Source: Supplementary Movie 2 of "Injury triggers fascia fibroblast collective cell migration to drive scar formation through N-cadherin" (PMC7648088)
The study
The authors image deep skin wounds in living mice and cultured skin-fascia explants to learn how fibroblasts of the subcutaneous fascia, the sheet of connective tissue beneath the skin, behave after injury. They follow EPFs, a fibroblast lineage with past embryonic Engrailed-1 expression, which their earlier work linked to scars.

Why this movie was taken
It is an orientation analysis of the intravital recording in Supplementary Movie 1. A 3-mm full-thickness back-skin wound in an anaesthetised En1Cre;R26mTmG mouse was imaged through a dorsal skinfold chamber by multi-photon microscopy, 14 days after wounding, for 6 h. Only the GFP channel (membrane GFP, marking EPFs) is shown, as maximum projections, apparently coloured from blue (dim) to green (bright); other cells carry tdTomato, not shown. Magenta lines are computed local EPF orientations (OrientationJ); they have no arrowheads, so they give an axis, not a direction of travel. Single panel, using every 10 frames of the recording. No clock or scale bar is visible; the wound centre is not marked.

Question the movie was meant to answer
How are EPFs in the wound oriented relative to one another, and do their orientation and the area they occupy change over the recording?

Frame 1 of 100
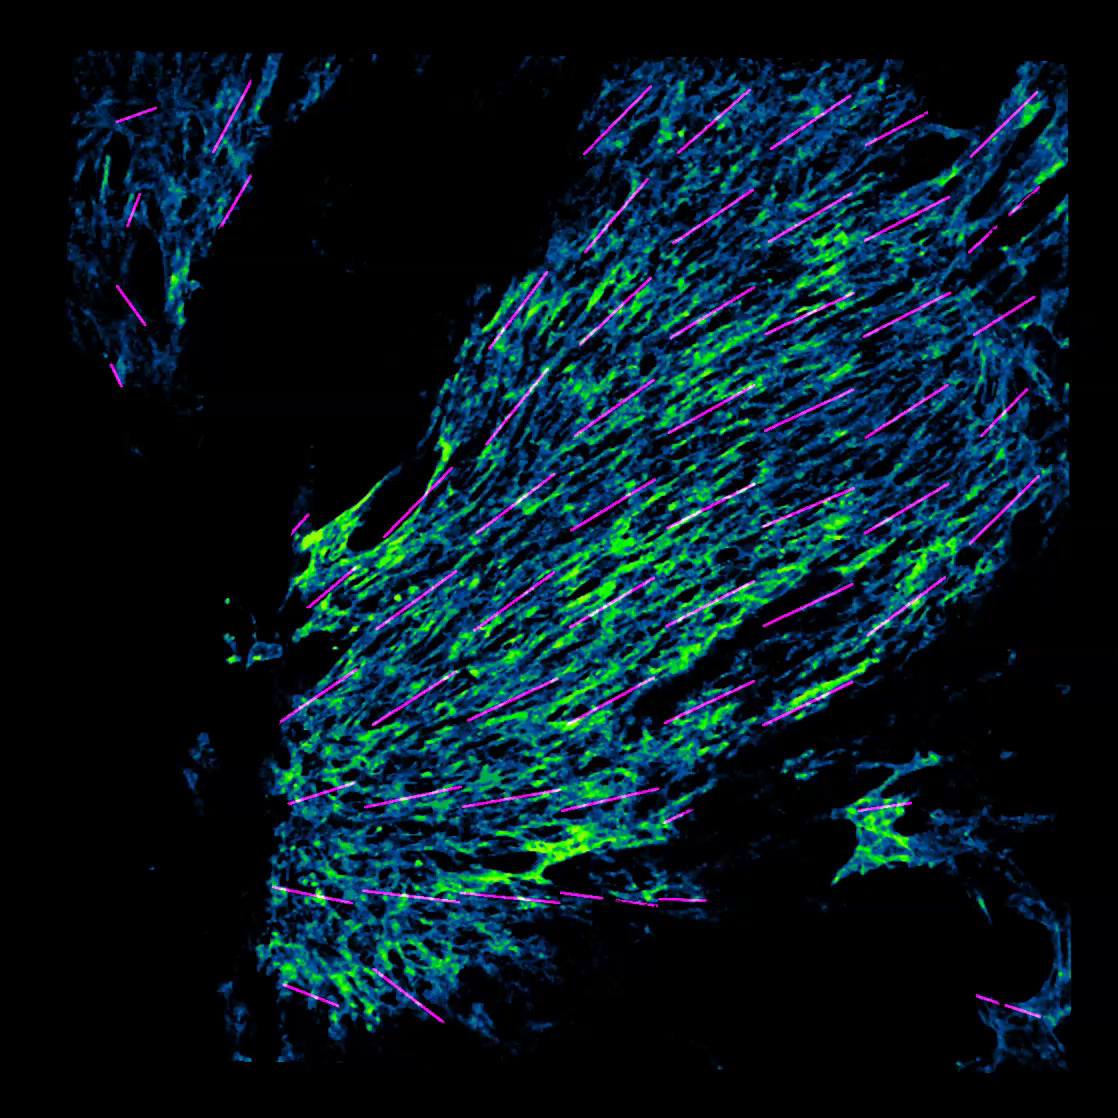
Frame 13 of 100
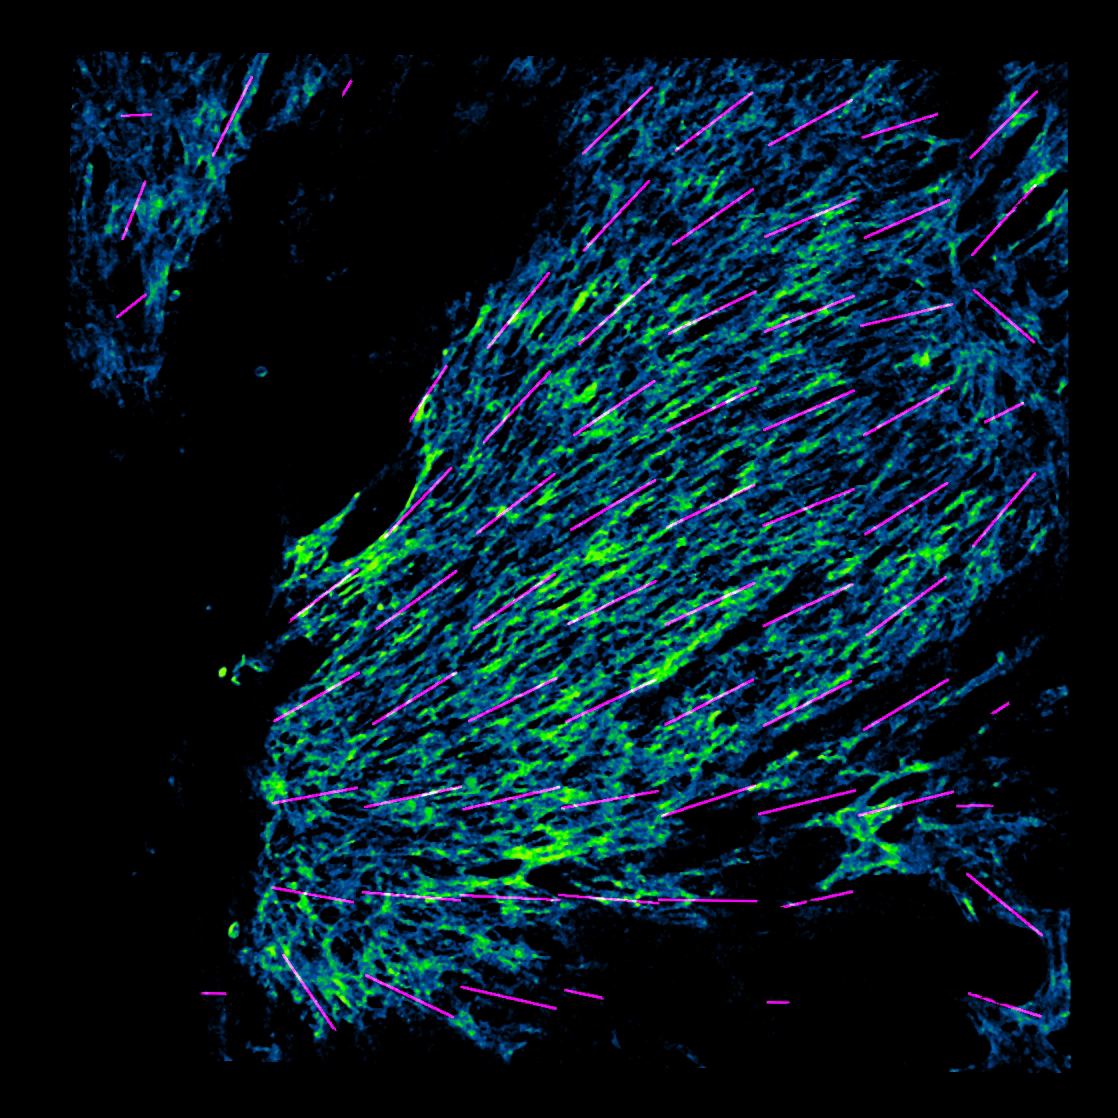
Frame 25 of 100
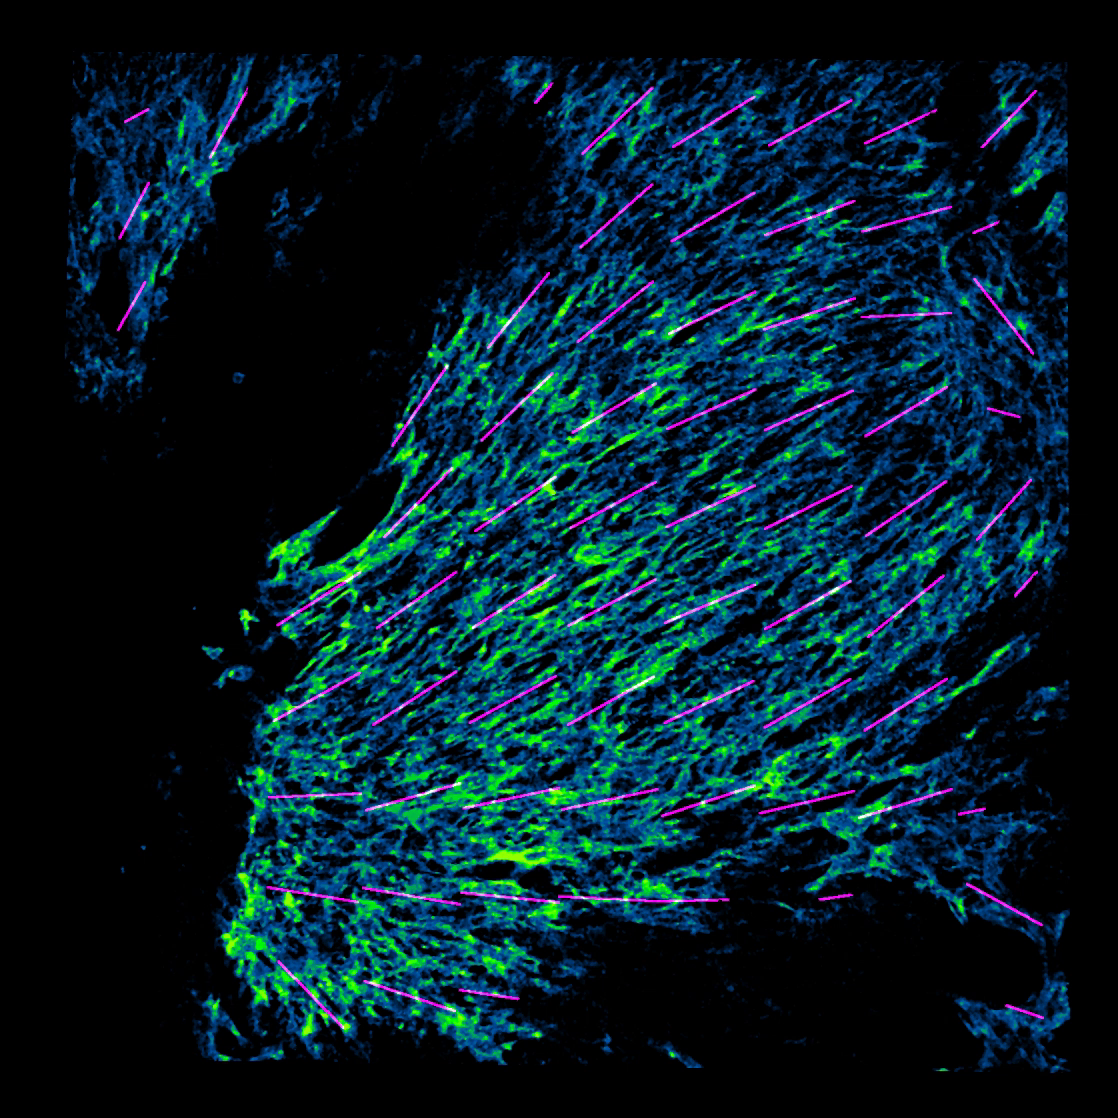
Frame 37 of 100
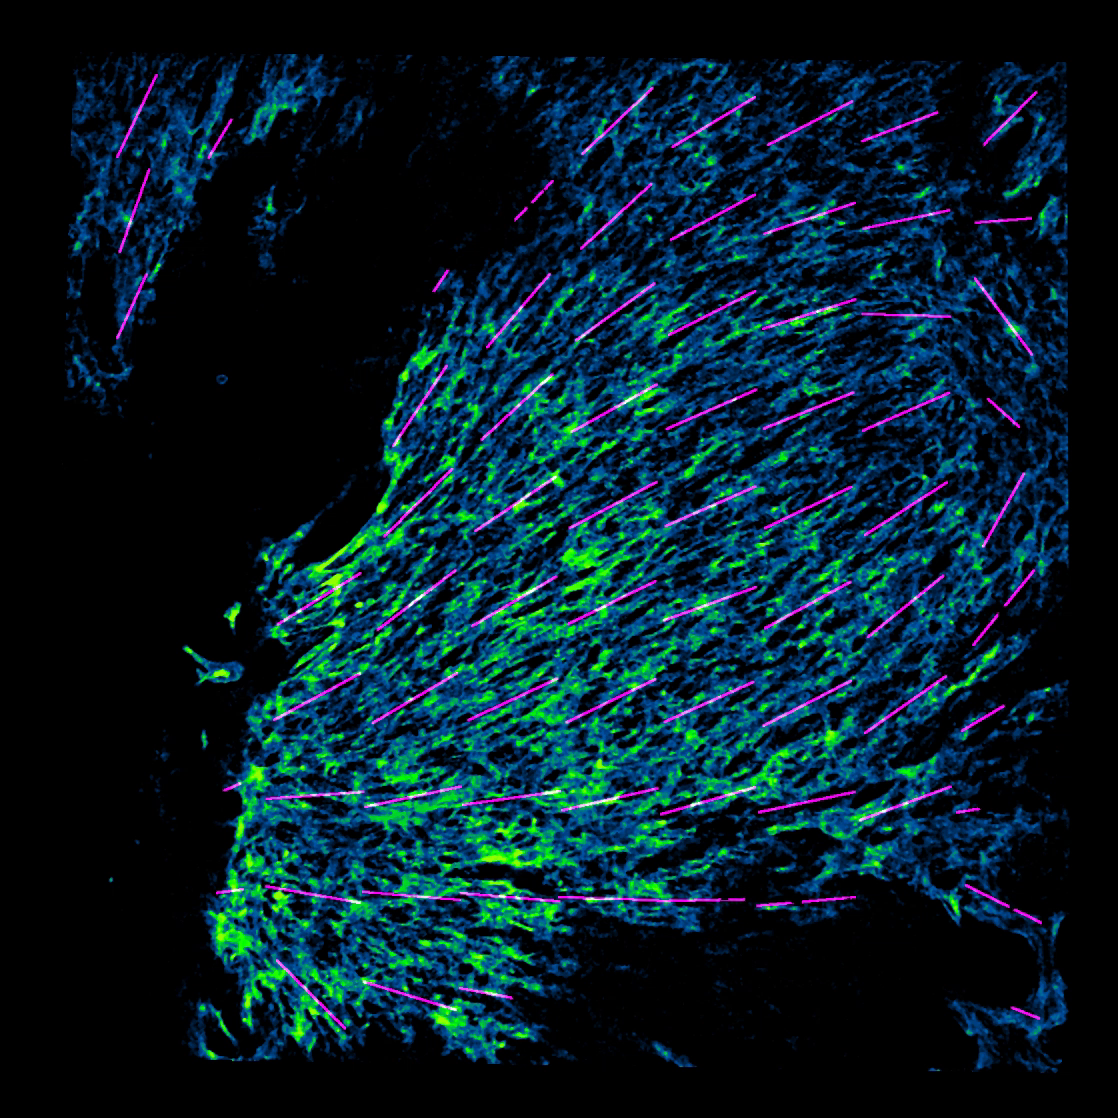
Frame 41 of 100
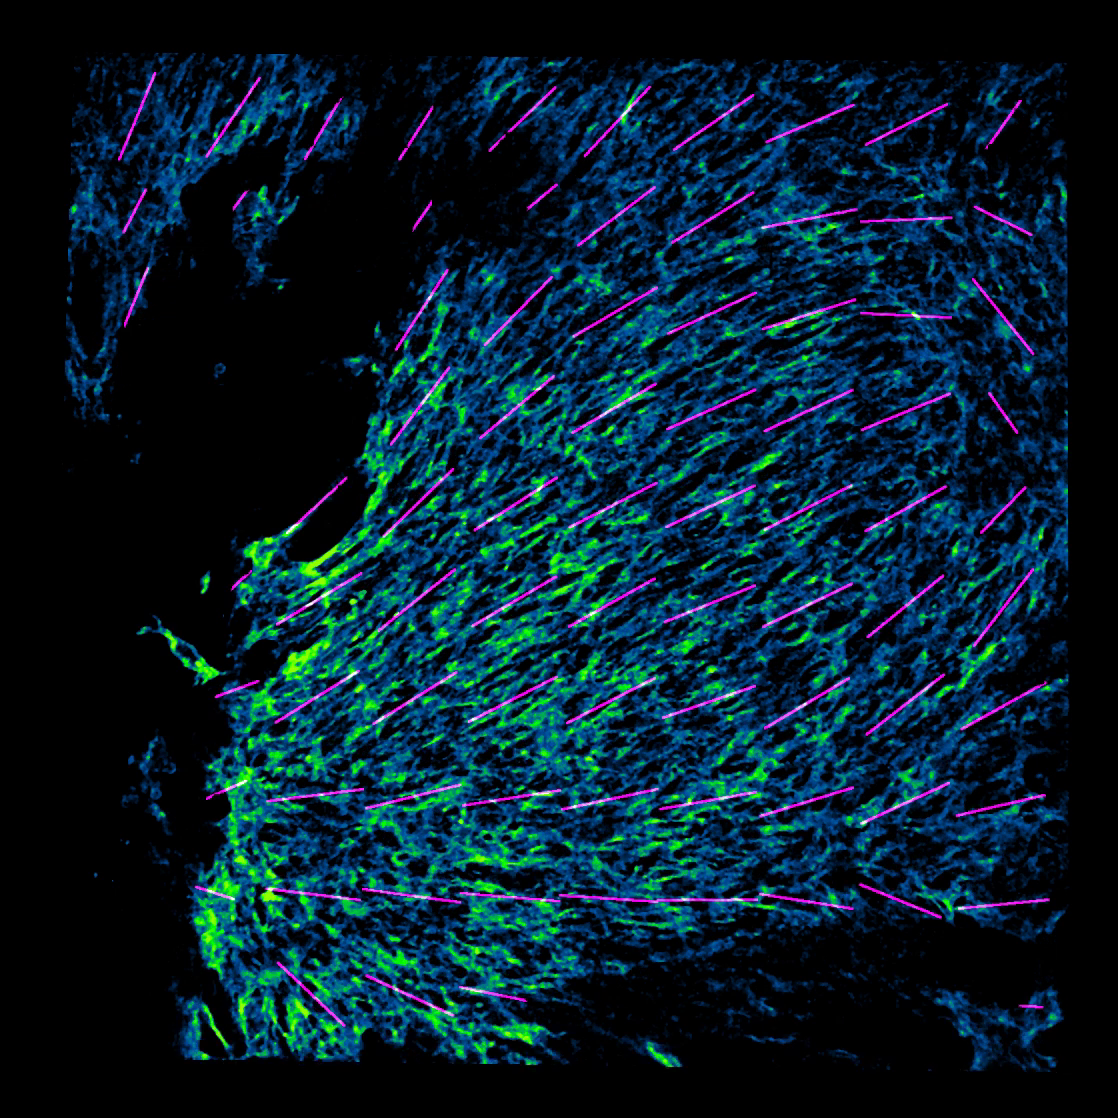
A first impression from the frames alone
The EPF sheet lengthens along its axis while converging on the notch, without losing core alignment. Seen: core EPFs and the group across the gap shift toward the fan end at every sampled step. EPFs at the margin opposite the fan move only about half as far over the recording, and tissue on either side of the notch moves partly toward each other. Core axes turn only a few degrees. Inference: unequal displacement means the tissue deforms internally and does not just slide. Stretch along the cell axis with convergence across it resembles convergent extension or a focused contractile pull, and would itself keep cells aligned. That would make alignment partly a result of flow rather than only its guide. Uneven skin sliding or tilting under the window is the main alternative.

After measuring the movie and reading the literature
Wound sheet stretches behind, shortens near its front
In one six-hour recording of a living mouse wound, the projected image of the scar-forming fibroblast sheet lengthens at the rear and shortens near the front while it moves toward the wound, and unlabelled-lineage tissue moves with it, so the sheet is not sliding as a rigid raft.

No 3D strain, unwounded-skin control or cut could be made from these files, so the cause of what follows is untested. The in vivo evidence is one wound.

EPFs fill a 14-day wound as an aligned sheet. Does it slide as a unit, crawl cell by cell, or deform? The first reader saw the rear margin move about half as far as the core. That holds. Movie 2 has eight time points matching the fuller Movie 1. Patches move 75-80 pixels leftward in both: 87-96 pixels of total displacement in mid-sheet and 54 at the opposite margin. Low-moving bodies show that 12-14 pixels of the downward motion is whole-field shift. GFP tissue converges across the gap, less in Movie 1 than in Movie 2, and tdTomato does not.

The proposed deformation needs revision. The average stretch axis lies 35-40 degrees from the core cell axis. The rear lengthens along its cells by 5-17% in GFP (2 of 2 regions) and the fan shortens by 5-8% (1 of 1), with the same signs in 3 of 3 data sets; the middle depends on box and time. Synthetic tests recover known strain. This is a stretched rear behind a shortening front, not convergent extension of the whole sheet.

tdTomato texture, with GFP regressed out, follows a similar path and gives the same signs, so EPFs are not moving alone; it lags at the rear, so some slip or depth shear is likely. Depth also changes: areas dark in Movie 2 already contain GFP in Movie 1, so its growing area overstates invasion. Because rear strain is nearly uniaxial, local flattening of a bent sheet remains possible.

What pulls? In one control explant the core shortens by 37% and its surround stretches by 25%; one Exherin explant shows neither, but has no comparable centre. In vivo motion slows threefold, as relaxation after mounting would. Contractile pull is the best account (about 0.5), with relaxation (0.3) and bending (0.17) open.

Core direction was kept (36.9 to 35.8 degrees), but local coherency fell from 0.60 to 0.50. Flow would turn cells by only 0-4 degrees, so its role in alignment cannot be judged.

The source paper plots displacement, orientation and fronts and reports collective movement; I found no strain or front/rear comparison. Dragging of fascia is reviewed, and whole-tissue contraction is known in collagen gaps (abstract only). This is a new case of a known kind.

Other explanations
1. Relaxation after mounting, anaesthesia or the saline depot: fits the threefold slowing; does not by itself predict a shortening front, though an obstacle could. About 0.3; untested.
2. Changing tilt or bending of the sheet: depth does change, since Movie 2 areas empty at t0 already hold textured GFP in Movie 1 (87 against 147 in filled areas), so Movie 2's area growth (0.44 to 0.67) overstates invasion. A single rigid tilt or magnification change would not give opposite signs in x and y at constant area, as GFP shows overall. But region by region the strain is nearly uniaxial, so a rear that flattens while the front steepens could mimic it. The +17% would need about 31 deg of tilt to vanish (my geometry). Not excluded; about 0.17 as main cause.
3. Stage drift: real but small (12-14 px in y); uniform shift gives no strain. Rejected as cause.
4. EPFs crawling through fixed surroundings: disfavoured because tdTomato texture moves too. It is slower at the rear (22 against 53 px) and differs from GFP by a median 17 px in x, so slip or depth shear is likely in addition.
5. Tracker artefact: disfavoured by synthetic controls.
6. Flow causes alignment: predicted cell rotation is 0 to -4 deg; too small to test. The fan shortens along its cells.

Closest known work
Nearest opened: PMC7648088 (source): same recording, collective migration, PIV; left as new are the front/rear strain division and the co-moving tdTomato texture.
PMC10461395 (opened by passages): review; EPFs drag matrix, vessels, nerves and macrophages into wounds like a conveyor belt. Same bulk transport; no strain map in passages read.
PMC8396603 (opened by passages): review of deformable, viscoelastic fascia mobilised into wounds; fits both the main account and the relaxation rival.
PMC4799373 (not opened; abstract opening only): 3D collagen microtissue gaps begin closing by contractility-mediated whole-tissue deformation. Same principle, in vitro.
PMC10665192 (not opened): fascia progenitors and contraction timing; general context.

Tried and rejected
Tracking all 71 Movie 1 frames returned no output; every fifth frame was used. SHG/blue tracking kept 31 of 196 points at r = 0.19, unusable; one rear SHG fibre moved about (-44,18) px at a low match of 0.48, so weak. Whole-sheet stretch along the cells failed. The fan's cell axis differs between projections (25 deg in Movie 2, 50 in Movie 1), though its shortening does not change sign. tdTomato fades (mean 61 to 39) and has larger fit residuals (20 against 14 px). Explant local strains scatter widely. Movie 4 folds and fades; not tracked. Micrometres not used: the Movie 1 scale bar is 83 px but its description gives no length.

